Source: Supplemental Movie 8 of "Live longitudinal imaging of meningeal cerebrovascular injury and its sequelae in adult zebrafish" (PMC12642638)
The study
The authors use a brief pulse from an ultrasonic dental scaler, applied to the closed skull, to rupture blood vessels in the meninges of adult zebrafish, then image vessels and immune cells repeatedly through the intact, translucent skull of living, intubated fish.

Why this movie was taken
It follows individual neutrophils in the dura. The fish is an adult Tg(lyz:DsRed2)nz50 transgenic; neutrophils are magenta and vessels are not labelled. Left, a schematic of the dorsal head with an orange box on the imaged region, which includes the superior sagittal sinus; middle, before injury; right, 1 day post-injury (dpi). The caption describes a single confocal plane. Comet tails mark tracked neutrophils travelling through the sinus, coloured by relative speed (blue slower, red faster); neutrophils in the surrounding tissue were not tracked. Each recording lasted about 10 min, only partly shown. Each panel has its own clock (h:min:s), starting at 0 and reading about 7:01 (before) and 9:16 (1 dpi) at the end. No scale bar is visible.

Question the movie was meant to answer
How do neutrophil number, distribution and movement in this region compare before and 1 day after injury?

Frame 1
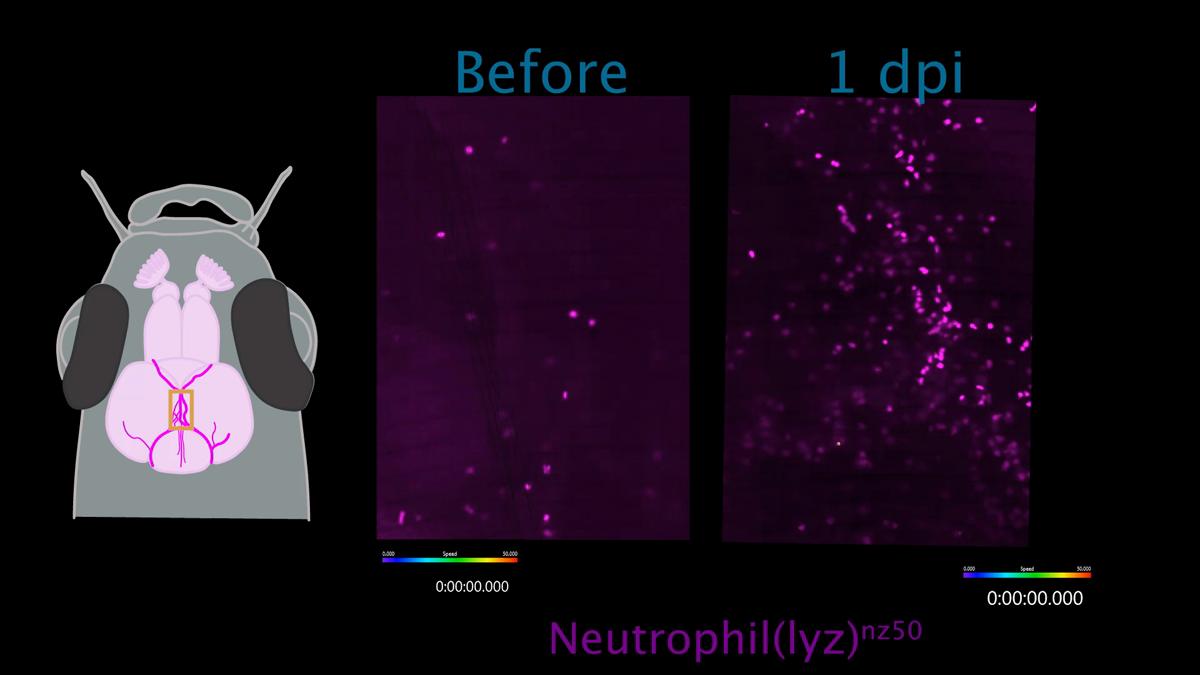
The dura here is a thin connective-tissue layer between skull and brain, drained along the midline by the superior sagittal sinus, a large vein. DsRed2 driven by lyz, a lysozyme promoter active in myeloid cells, marks the neutrophils. In uninjured tissue these cells generally circulate in the blood, with a few patrolling or resting outside the vessels. Vessel rupture releases blood and damage signals; in other wounds, these prompt endothelium to capture passing neutrophils, which then crawl out and migrate toward the injury. The two recordings ask whether that supply is still arriving through the sinus a day later, and how cells already present behave.

Before injury, the dura is in a quiet state: only about twenty neutrophils are discernible, mostly isolated and rounded. At 1 dpi it holds well over a hundred, concentrated in an irregular band near the midline and toward one side, with tight clusters and some elongated cells suggestive of crawling. Fainter neutrophils probably lie partly out of focus, or express less reporter. The accumulation has therefore already happened, which fits recruitment rather than local division, since mature neutrophils do not divide. With vessels unlabelled and no tracks yet drawn, this frame cannot separate cells inside the sinus from those in tissue, or show who is moving.

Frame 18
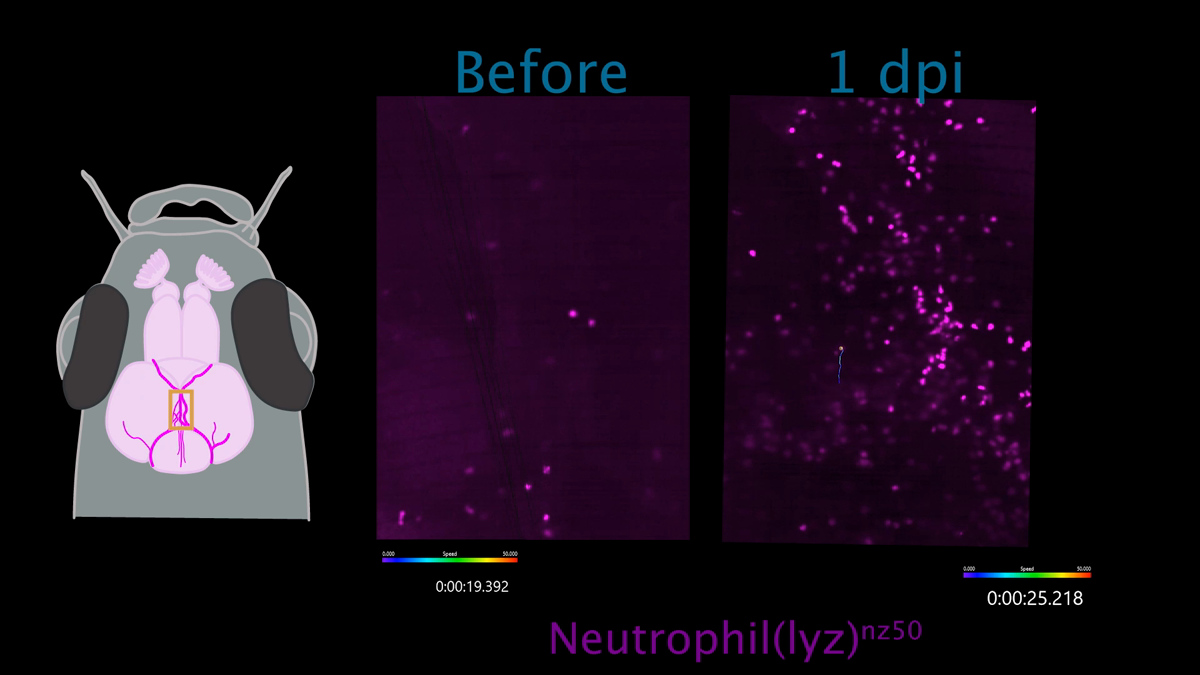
Two neutrophil behaviours now separate. Before injury, several of the cells I counted were only passing through: three bright ones and another newly appearing cell glide rostrally along smooth paths and leave within about 25 s, as expected of cells carried by blood. Another bright cell simply disappears, through flow or by leaving the focal plane. A handful, including one pair, stay put and are probably arrested or resident.

At 1 dpi, most of the dense midline and lateral band holds its position for 25 s, so these cells are adherent or in tissue rather than flowing freely. One tracked neutrophil in the sinus moves rostrally about a dozen cell diameters along a nearly straight path, slowing and then speeding up again, while an untracked neutrophil ahead of it covers the same route faster. The tracked cell's pace is far too fast for amoeboid crawling. It probably rolls along the endothelium on brief selectin bonds, an early step in recruitment, although slow venous flow could also explain it. It does not stop, so capture is not shown.

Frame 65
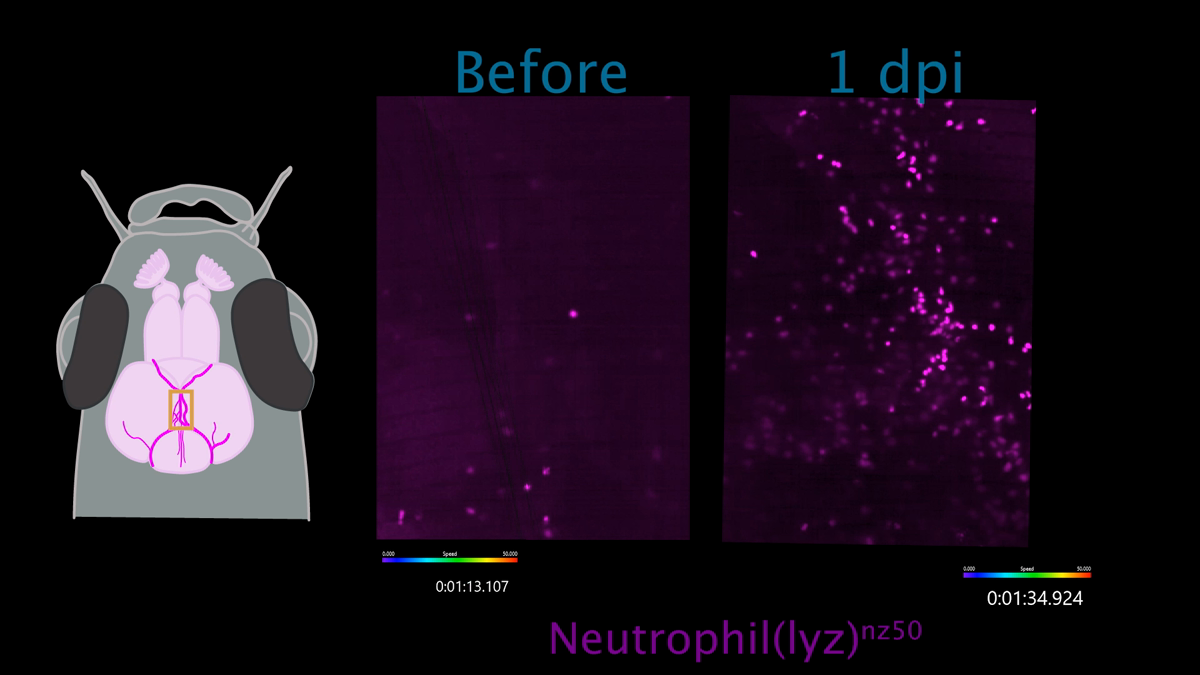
At 1 dpi neutrophils are flowing up two branches of the sinus, not one. Three tracked cells pass rostrally along one curved branch, one behind another, and leave the field. Each moves slowly through the middle stretch, then accelerates where the route bends laterally. Several untracked neutrophils meanwhile run rostrally through the other branch, which passes along and through the dense band. The tracked transits therefore undercount delivery, and the band lies around a vessel that is still perfused.

Because successive cells change speed at the same place, local flow, set by vessel width or joining branches, explains the pattern better than rolling alone, though brief wall contacts could contribute. None of the tracked cells arrests, and the dense band barely shifts, so its cells are probably adherent or retained in tissue.

Before injury, one of the pair I thought settled lets go: from about 0:36 it moves away from its brighter neighbour, follows a smooth curved route rostrally and exits by about 1:01. It was probably held at a vessel wall and released into flow. Around 1:02–1:10 another untracked neutrophil leaves rostrally toward the opposite side, probably along a separate tributary or branch.

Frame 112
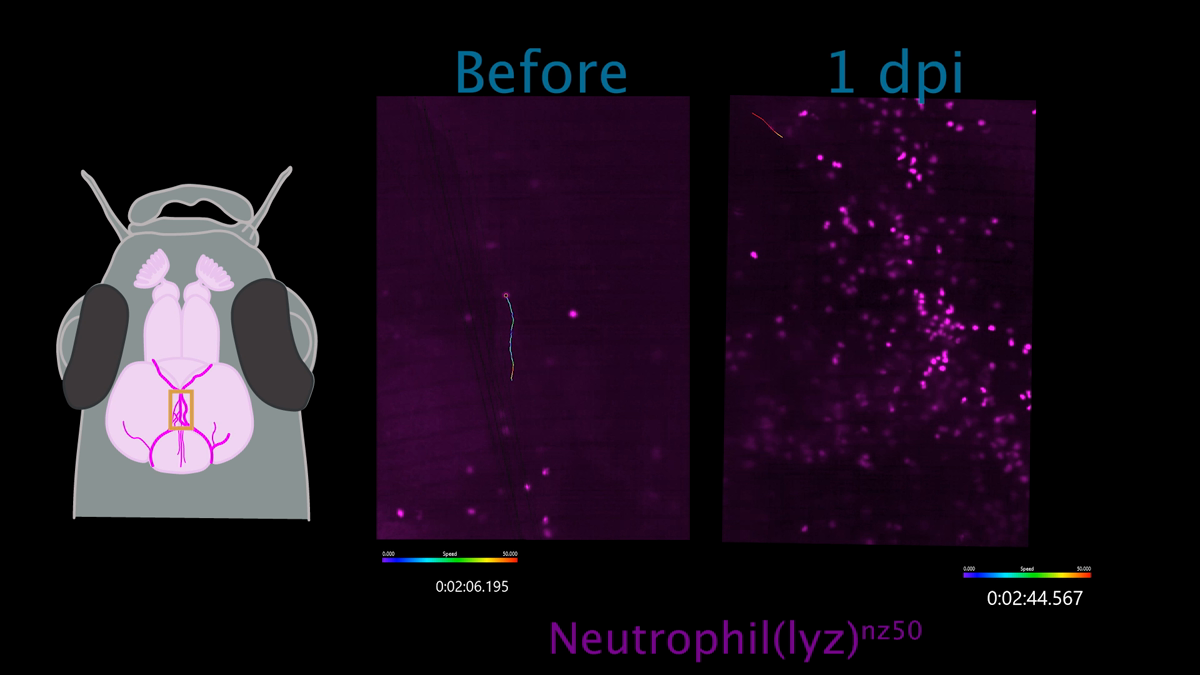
Neutrophils pass through the sinus in the uninjured dura too, so this traffic is normal circulation rather than a response to injury. Before injury, two tracked cells enter one after the other from the caudal side and move rostrally. The first crosses the field in about half a minute, slowing partway, then leaves at the lateral bend. The second runs in a separate, parallel branch or lane at roughly half that speed and is still in transit.

At 1 dpi, delivery is much heavier. From about 2:00 a train of some ten neutrophils, mostly untracked, moves rostrally through the tracked branch, bunching in its slow middle stretch and spreading out again beyond it. In the other branch, one untracked neutrophil slows to a creep of about a quarter of a cell diameter per second along the caudal edge of the dense cluster at about 2:17–2:43, then speeds up and moves on. That pace beside retained cells suggests rolling or dragging along inflamed endothelium, although very sluggish local flow is possible.

The dense band holds its place, as does the bright lone cell before injury. None of the cells seen passing joins the band, but the sinus could still be supplying it.

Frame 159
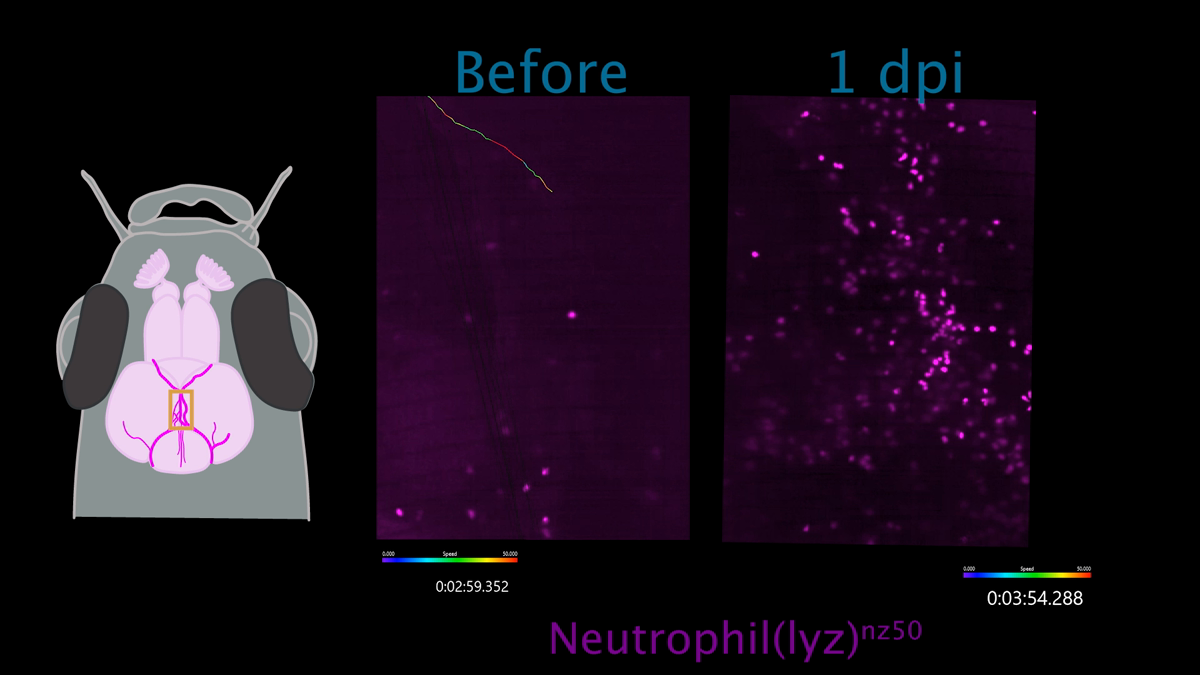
At 1 dpi a neutrophil now stops inside the traffic stream. In the tracked branch several untracked cells slow through the middle stretch, and from about 3:42 one of them holds a fixed spot while others come up behind it, pass it and continue rostrally. Firm but perhaps reversible adhesion to the endothelium fits best, because blood is evidently still moving past it. In the other branch, another neutrophil creeps along the caudal edge of the dense cluster at about 3:31–3:56, whereas an earlier cell crossed the same stretch in a few seconds. Such different speeds at one place point to wall contact by individual cells, or different lanes, rather than vessel shape alone. No cell is tracked here for about 70 s, but traffic has not paused. The dense population keeps its place.

Before injury, the slower cell from the last interval continues rostrally, speeds up at the lateral bend and exits. A third cell then enters from the caudal side along the other branch and crosses in roughly 20 s. The routes converge rostrally, suggesting parallel branches that join. This cell passes right beside the stationary bright neutrophil, which does not move, so that neutrophil is probably held on or just outside the vessel wall.

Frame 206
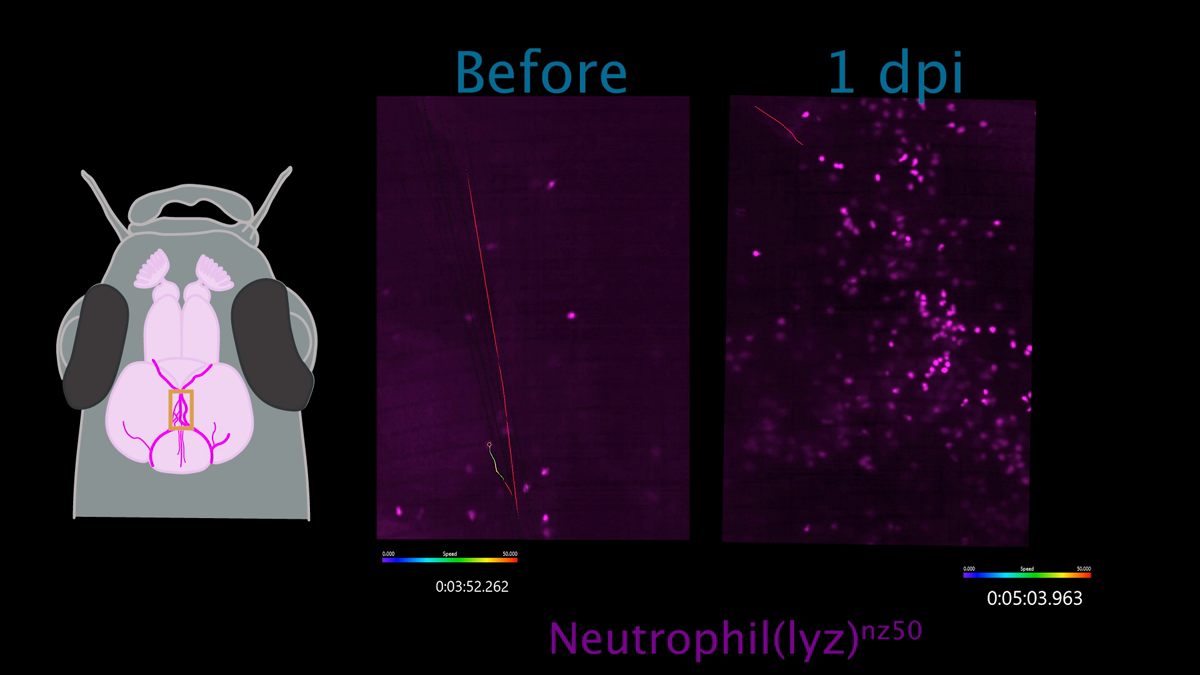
At 1 dpi the arrested neutrophil lets go. It has held its spot in the tracked branch for nearly 40 s while others pass; at about 4:21 it detaches and moves rostrally with the stream. In other vessels, leukocytes still for more than 30 s are scored as adherent (PMC7700516), so this is probably reversible adhesion rather than completed recruitment. One tracked neutrophil then creeps through the same middle stretch, speeds up and leaves at the lateral bend. Untracked neutrophils continue up both branches, including several that pass through the dense population within a few seconds of each other from about 4:40. That population and the isolated lateral cell stay in place, so passage, temporary arrest and retention occur side by side.

Before injury, two tracks show very fast rostral runs that span most of the field in one or two seconds. The cells themselves are glimpsed at most once on these routes, so the speeds rest on the tracking and are uncertain. Two untracked neutrophils instead glide steadily past the lone bright cell and curve rostrally over about 20 s, and a tracked slower cell is entering from the caudal side as the interval ends. Different branches or positions across the vessel, faster centrally and slower near the wall, probably explain this spread.

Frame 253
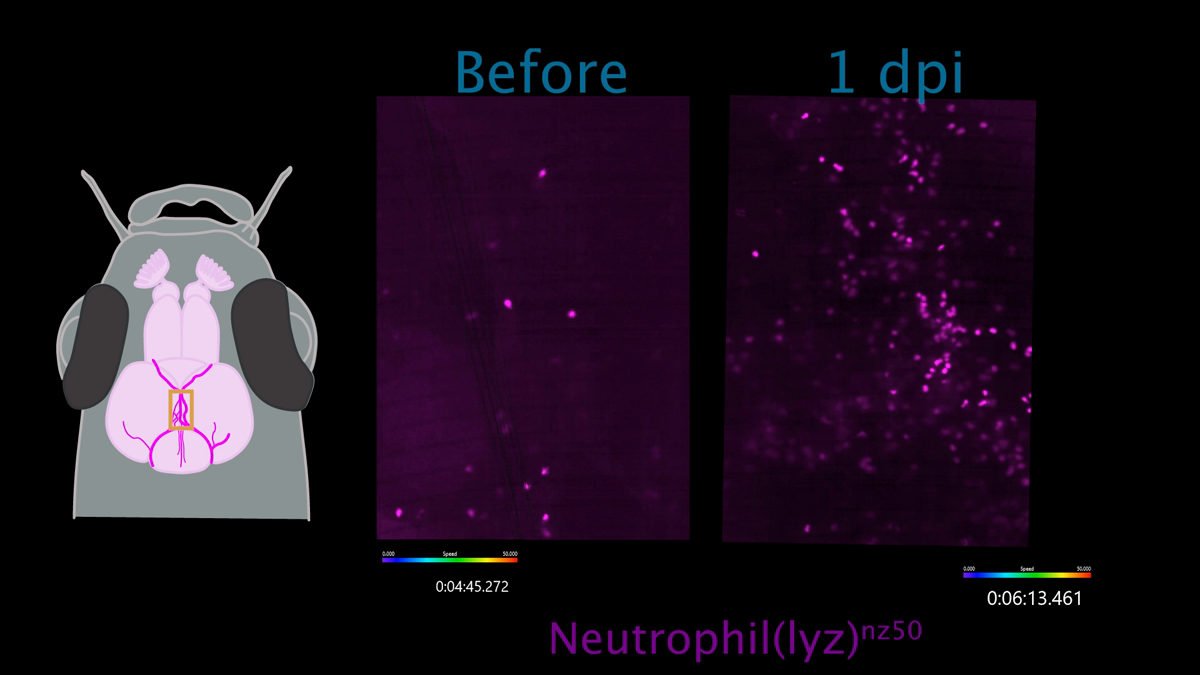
In the uninjured dura, one neutrophil appears to have been held beside the sinus route, which shows that brief retention is not peculiar to injury. A bright cell appears next to the route at about 3:59, and two tracked cells pass it one behind the other, continue rostrally, speed up at the lateral bend and leave. The newcomer holds its place for about 45 s. It probably arrested on the vessel wall or in a side branch, though its arrival was not seen and entry from another depth is possible. Occasional brief adhesion is expected in healthy venous endothelium.

At 1 dpi, an untracked neutrophil again creeps along the caudal edge of the dense cluster at about 5:11–5:21, then speeds up and moves on. A tracked neutrophil in the other branch then makes a very fast rostral run, drawn within a second or two, while other bright cells pass through the rostral stretch. Slower untracked cells follow the same branch afterward. Such different speeds show that vessel shape alone does not set the pace; lane position or wall contact probably matters too. The dense population stays put, with no new lasting recruit evident.

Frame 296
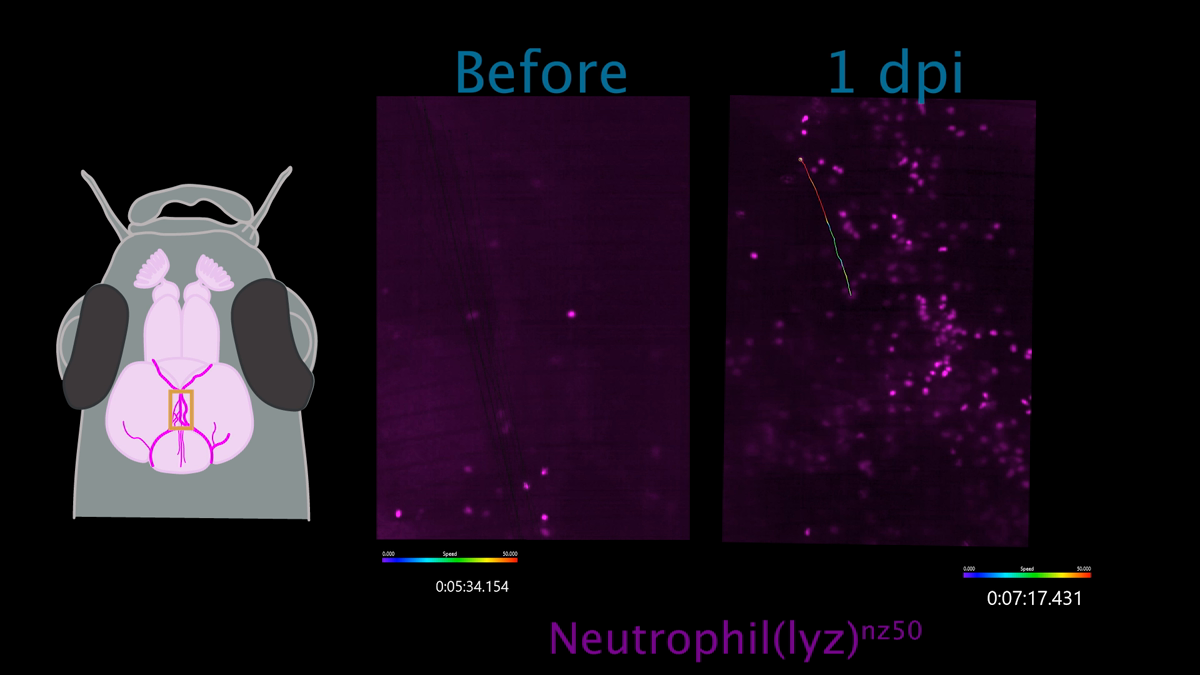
Release, not lasting capture, is the fate of the neutrophil held beside the uninjured sinus route. At about 4:55 it begins to move, shifts slowly at first, then accelerates rostrally and leaves at the field edge by about 5:07. It can be followed throughout, so this is the same cell rejoining the flow after nearly a minute. Its hold was therefore probably weak, reversible adhesion, as healthy endothelium can allow. Another track then shows a cell crossing the field within a second or two, close to the lone bright cell, which stays anchored.

At 1 dpi, one tracked neutrophil enters the middle stretch quickly, slows almost to a standstill around 7:00, then accelerates into the lateral bend. Several untracked cells have just come through this branch, so delivery is continuous. Slowing at this familiar place suggests a local feature, either sluggish flow or wall contact that lets go. In the other branch, an untracked neutrophil has slowed on its way up and is reaching the caudal edge of the dense cluster as the interval ends. The cluster itself stays put: a neutrophil can nearly stop in the sinus without joining it.

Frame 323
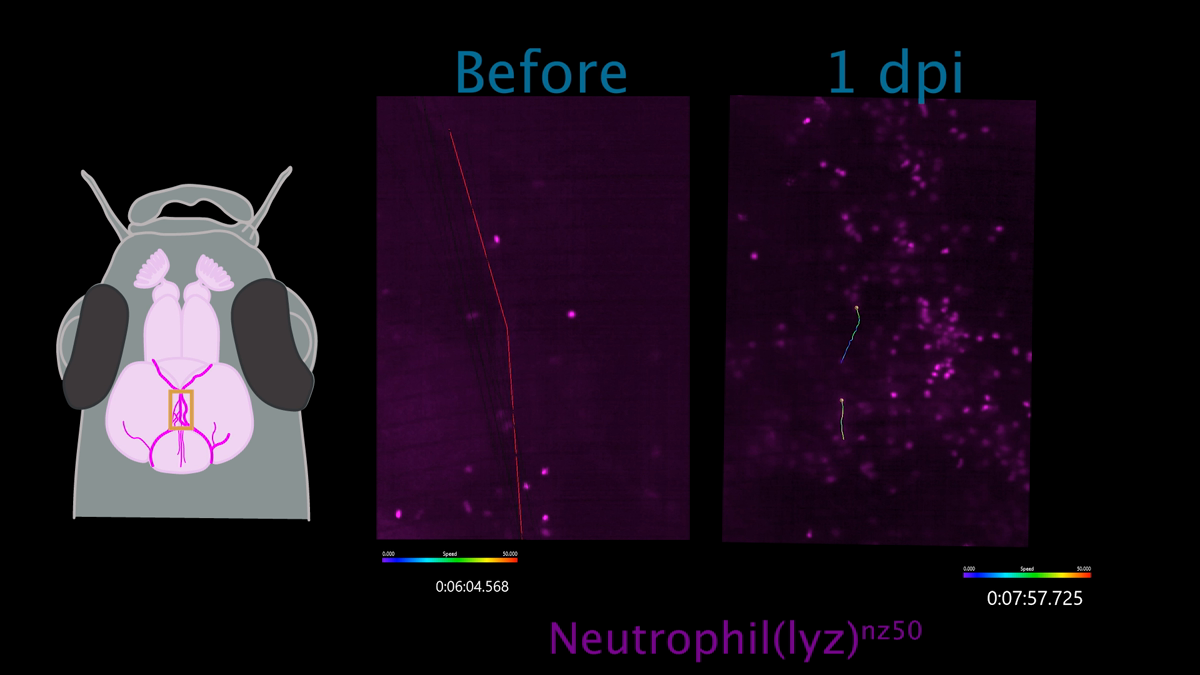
At 1 dpi one neutrophil almost joins the retained population. In the untracked branch it creeps along the caudal edge of the dense cluster from about 7:20, covering only some six cell diameters in nearly 40 s, and is only just picking up speed as the interval ends. This is the slowest passage so far and probably means sustained wall contact, although stagnant local flow is possible. In the tracked branch, two neutrophils follow one behind the other. The leader enters at about 7:37, drops to roughly half its speed where its path shifts sideways, and picks up again by 7:58, before reaching the bend; the follower is only entering that stretch. The surrounding population stays put, and neither tracked cell joins it.

Before injury, no tracked cell passes for about 25 s, then a track crosses nearly the whole field within a second or two, probably recording a cell in faster central flow. Another neutrophil comes into view beside this route, over a faint stationary one, in the last two frames. It has already shifted rostrally, so it is a separate moving cell. The lone bright cell remains anchored.

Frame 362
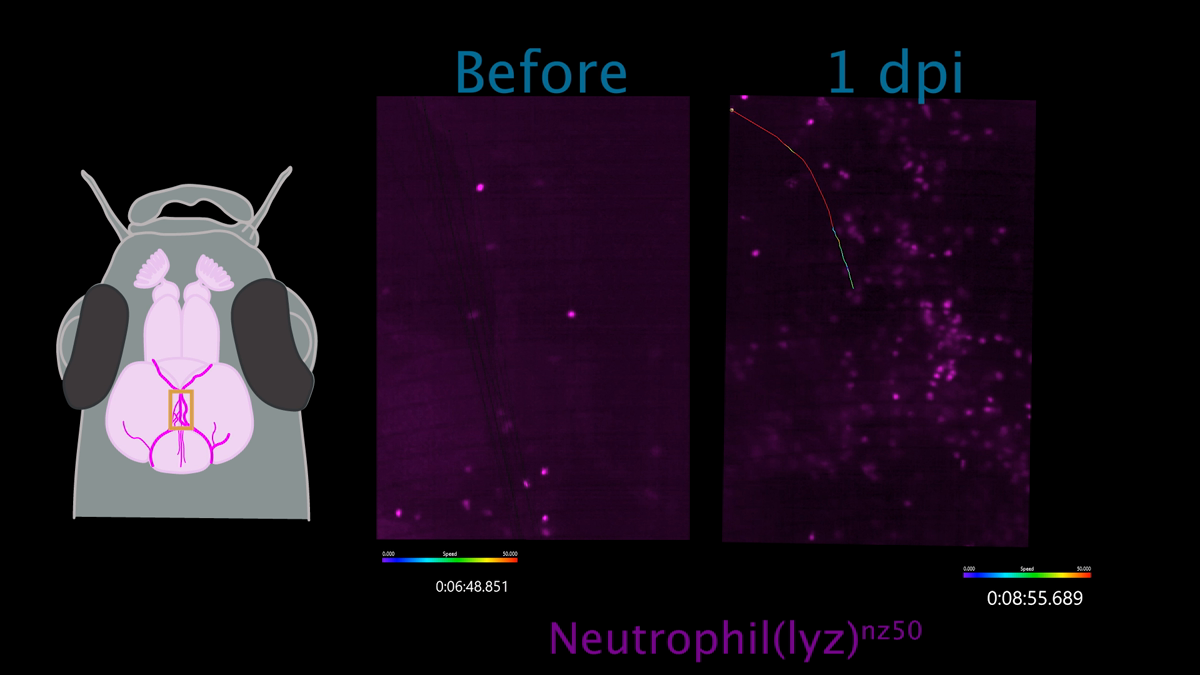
Neutrophils at 1 dpi keep slowing in the same two places. In the tracked branch the follower repeats the leader's pattern: it enters fast, drops to a crawl by about 8:06 where the path shifts sideways, then covers roughly three times as much distance in the next 10 s as it reaches the lateral bend. A third tracked neutrophil, first seen about 8:27, is slow on approach, slows again farther along, then accelerates and reaches the field edge by 8:56. In the other branch, an untracked cell creeps along the caudal edge of the dense cluster from about 8:39 to 8:56. Something fixed sets where cells slow: a joining branch, a wider lumen or a sticky patch of endothelium. Since cells differ so much in how far they slow there, wall contact probably adds to geometry. The dense population holds its place, so retention still outweighs any visible new capture.

Before injury, another neutrophil makes a fast tracked run. The untracked cell beside the route glides steadily rostrally and leaves by about 6:18, while the faint stationary one remains behind. A second begins the same glide at about 6:41. The lone bright cell stays anchored.

